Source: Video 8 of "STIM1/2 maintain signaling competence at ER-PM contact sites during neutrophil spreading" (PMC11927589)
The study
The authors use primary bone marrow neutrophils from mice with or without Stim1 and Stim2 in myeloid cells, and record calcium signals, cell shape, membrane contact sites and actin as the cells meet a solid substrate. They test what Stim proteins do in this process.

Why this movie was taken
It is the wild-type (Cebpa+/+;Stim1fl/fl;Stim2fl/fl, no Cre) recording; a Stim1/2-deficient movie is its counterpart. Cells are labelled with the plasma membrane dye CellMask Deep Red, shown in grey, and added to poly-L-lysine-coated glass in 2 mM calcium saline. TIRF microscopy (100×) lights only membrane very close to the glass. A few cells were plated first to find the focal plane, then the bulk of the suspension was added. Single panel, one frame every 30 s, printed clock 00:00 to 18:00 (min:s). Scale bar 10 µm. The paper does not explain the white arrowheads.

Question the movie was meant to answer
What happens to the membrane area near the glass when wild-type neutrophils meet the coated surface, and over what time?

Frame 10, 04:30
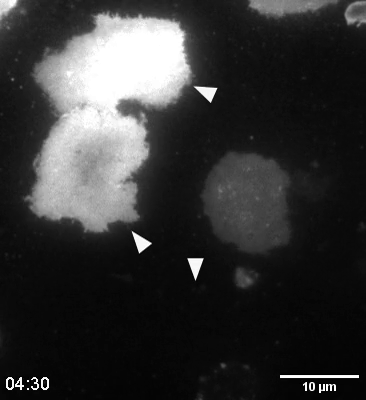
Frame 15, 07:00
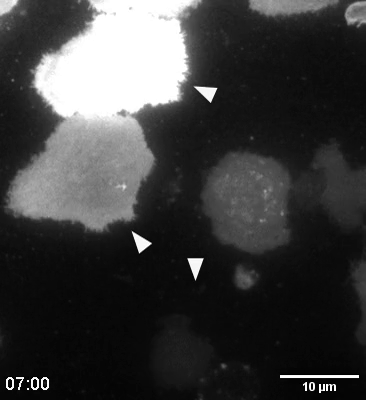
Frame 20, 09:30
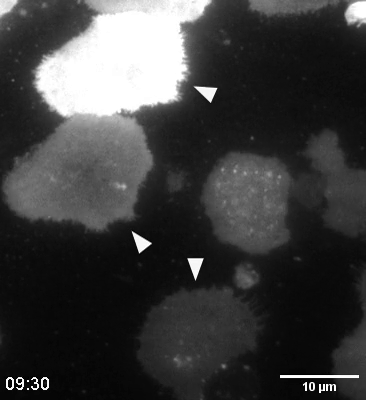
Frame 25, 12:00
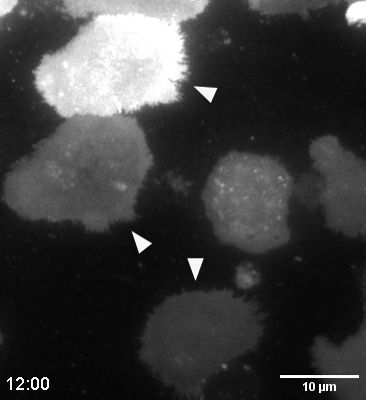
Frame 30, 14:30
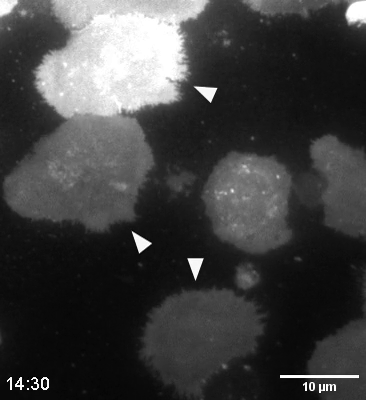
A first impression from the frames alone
Closed edge gaps may leave long-lived bright membrane scars fixed to the glass. Seen: a bright spot forms beside the lower cell's side notch by about 04:30-05:30. It becomes cross-shaped as the notch fills and stays in place as a broader blob to 18:00. In the upper cell, a bright streak runs inward from nearly the same margin site where the bare pocket was closed. It is readable from about 12:00 and persists to the end. Inference: when two protrusions of one margin meet, surplus membrane may be trapped as a fold or double layer that relaxes slowly. The cell would then keep a record of how its footprint closed, unlike the mobile puncta elsewhere. Saturation hides when the upper streak formed, so the link is weaker there.

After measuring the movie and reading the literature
One closed edge notch left a lasting spot
In one spreading mouse neutrophil a bright membrane spot appeared at the tip of an edge notch as the notch filled and stayed put for over 12 minutes, but only 1 of 14 measurable filled gaps did this, so it is not shown to be a general scar of gap closure.

As a neutrophil flattens on glass its margin advances unevenly, and notches between protrusions are later filled. The first reader proposed that such closures trap membrane and leave a lasting scar. The repeat test goes against that: of 14 distinct filled gaps that could be measured in eight cells, one carried a clear spot (1 of 6 wild-type, 0 of 8 Stim1/2-deficient). The tests of cause, a volume or endosome marker, faster imaging or electron microscopy, cannot be run here.

The one case is real. In the lower marked cell the notch is dark to its apex at 04:00 and filled at 04:30. A faint rise becomes a distinct spot by 05:30-06:00, peaking at 1.7 times its surroundings, and stays within about a pixel (0.13 um) to 18:00. The glass was blank beforehand and the frame did not drift. No sampled position of similar edge depth in that cell matched it. But it does not relax: its excess signal rises from 2504 at 06:00 to 4227 at 18:00.

The upper streak is marginal. As a line it is brighter than about 96% of comparable margin lines, but it was picked afterwards, is unremarkable as a spot, and saturation hides its origin.

I also asked the question in reverse. Of 32 fixed interior spots in the wild-type movie, 6 lay near a former gap against 2.7 expected at matched edge distance (p 0.043); without the reported spot it is 5 of 31 against 2.6 (p 0.11). That is a hint at most, and 26 spots had no recorded gap nearby. The supposed contrast with mobile puncta is wrong: many other puncta are just as fixed. The only strong hit in the deficient movie was a dot already on the glass.

Seen, then: one spot, at one notch, in one cell. Untested: that it is a fold, and that closure made it. I favour a pocket, fold or vesicle made there (about 45%) over a chance docked endosome (about 38%); cells had 15 min with dye at 37 C. A particle in the notch mouth may have held the edge back.

The paper measures footprint area only; Fig. 4C prints the last frame without marking this, and its EM figures do not count ventral folds. The nearest result I opened is fibroblast ventral reservoirs, resorbed in 2-3 min (PMC4490354). What is left as new is one longer-lived case: a modest curiosity.

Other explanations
1) Dye-positive endosome/granule cluster docked by chance (about 38%). FOR: 15 min at 37 C with dye before plating; stationary spots where no gap closed, e.g. third cell (176,359) and (189,359) in the first contact zone; brightness does not decay. AGAINST: tight coincidence in place and time; it is the only strong deep-interior spot of that cell in f12-16. The site was chosen after the fact. 2) Close-contact or adhesion focus nearer the glass (about 12%): not separable; a 1.5-1.7x rise does not prove a double layer. 3) Glass debris (about 5%): blank at the site in f1-6. But debris fully explains the KO hit at (229,157), and a dot at about (131,176) in the notch mouth (max 19-30, f1-6) may have held the edge back. 4) Drift and saturation: excluded for the lower spot; saturation is not excluded for the upper streak.

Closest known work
Nearest: PMC4490354 (opened by passages): 0.5-1 um membrane reservoirs and vacuole-like dilations at the fibroblast-substrate interface after stretch release or osmotic change. Same: bright ventral membrane accumulations; slow de-stretch leaves accumulations at the cell edge. Differs: imposed deformation and resorption in about 2-3 min, though collapsed remnants are reported to remain under some conditions (e.g. ATP depletion). Left as new: one spontaneous case, at a notch apex in a spreading neutrophil, kept for over 12 min. PMC8185649 (opened by passages): WAVE at saddle curvature, self-straightening lamellipodia and hole sealing, in neutrophil-like HL60 with the same dye and TIRF; the passages read report no residue. PMC5575107 (opened by passages): neutrophil wrinkles supply spreading area. PMC3728925 (opened by passages): folds smoothed as epithelial cells spread. PMC4179697 (abstract only): cup closure into macropinosomes.

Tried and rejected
Against the reading: 13 of 14 measurable gaps negative; KO hit was a glass dot, 34 at f1; excess does not decline; other puncta are as fixed; 26 of 32 fixed spots lie away from any recorded gap, and the enrichment is lost without the reported spot (p 0.11); upper streak within the spot null; two first contact patches of the upper cell joined by f7 with spots inside the patches, not on the seam.
Borderline, not counted as hits: third cell (196,388), contrast 1.12-1.13, p 0.03-0.05 in a check but 0.067; static cell 1.08, p 0.04 at the 0.5 outline threshold but 0.37 at 0.4; upper cell (94,13), 1.12, p 0.034, beside a neighbour, in a check, but its merged later site gives 1.02, p 0.55.
For it: upper line p 0.042. An unmatched version of the spot test (6 of 36) overstated enrichment and was replaced by a check. The same test is empty in the KO, where almost no interior area lay near gaps.
Limits: few cells, non-independent sites, outline threshold changes the list, 30 s sampling, 8-bit compressed video; several comparisons, uncorrected.

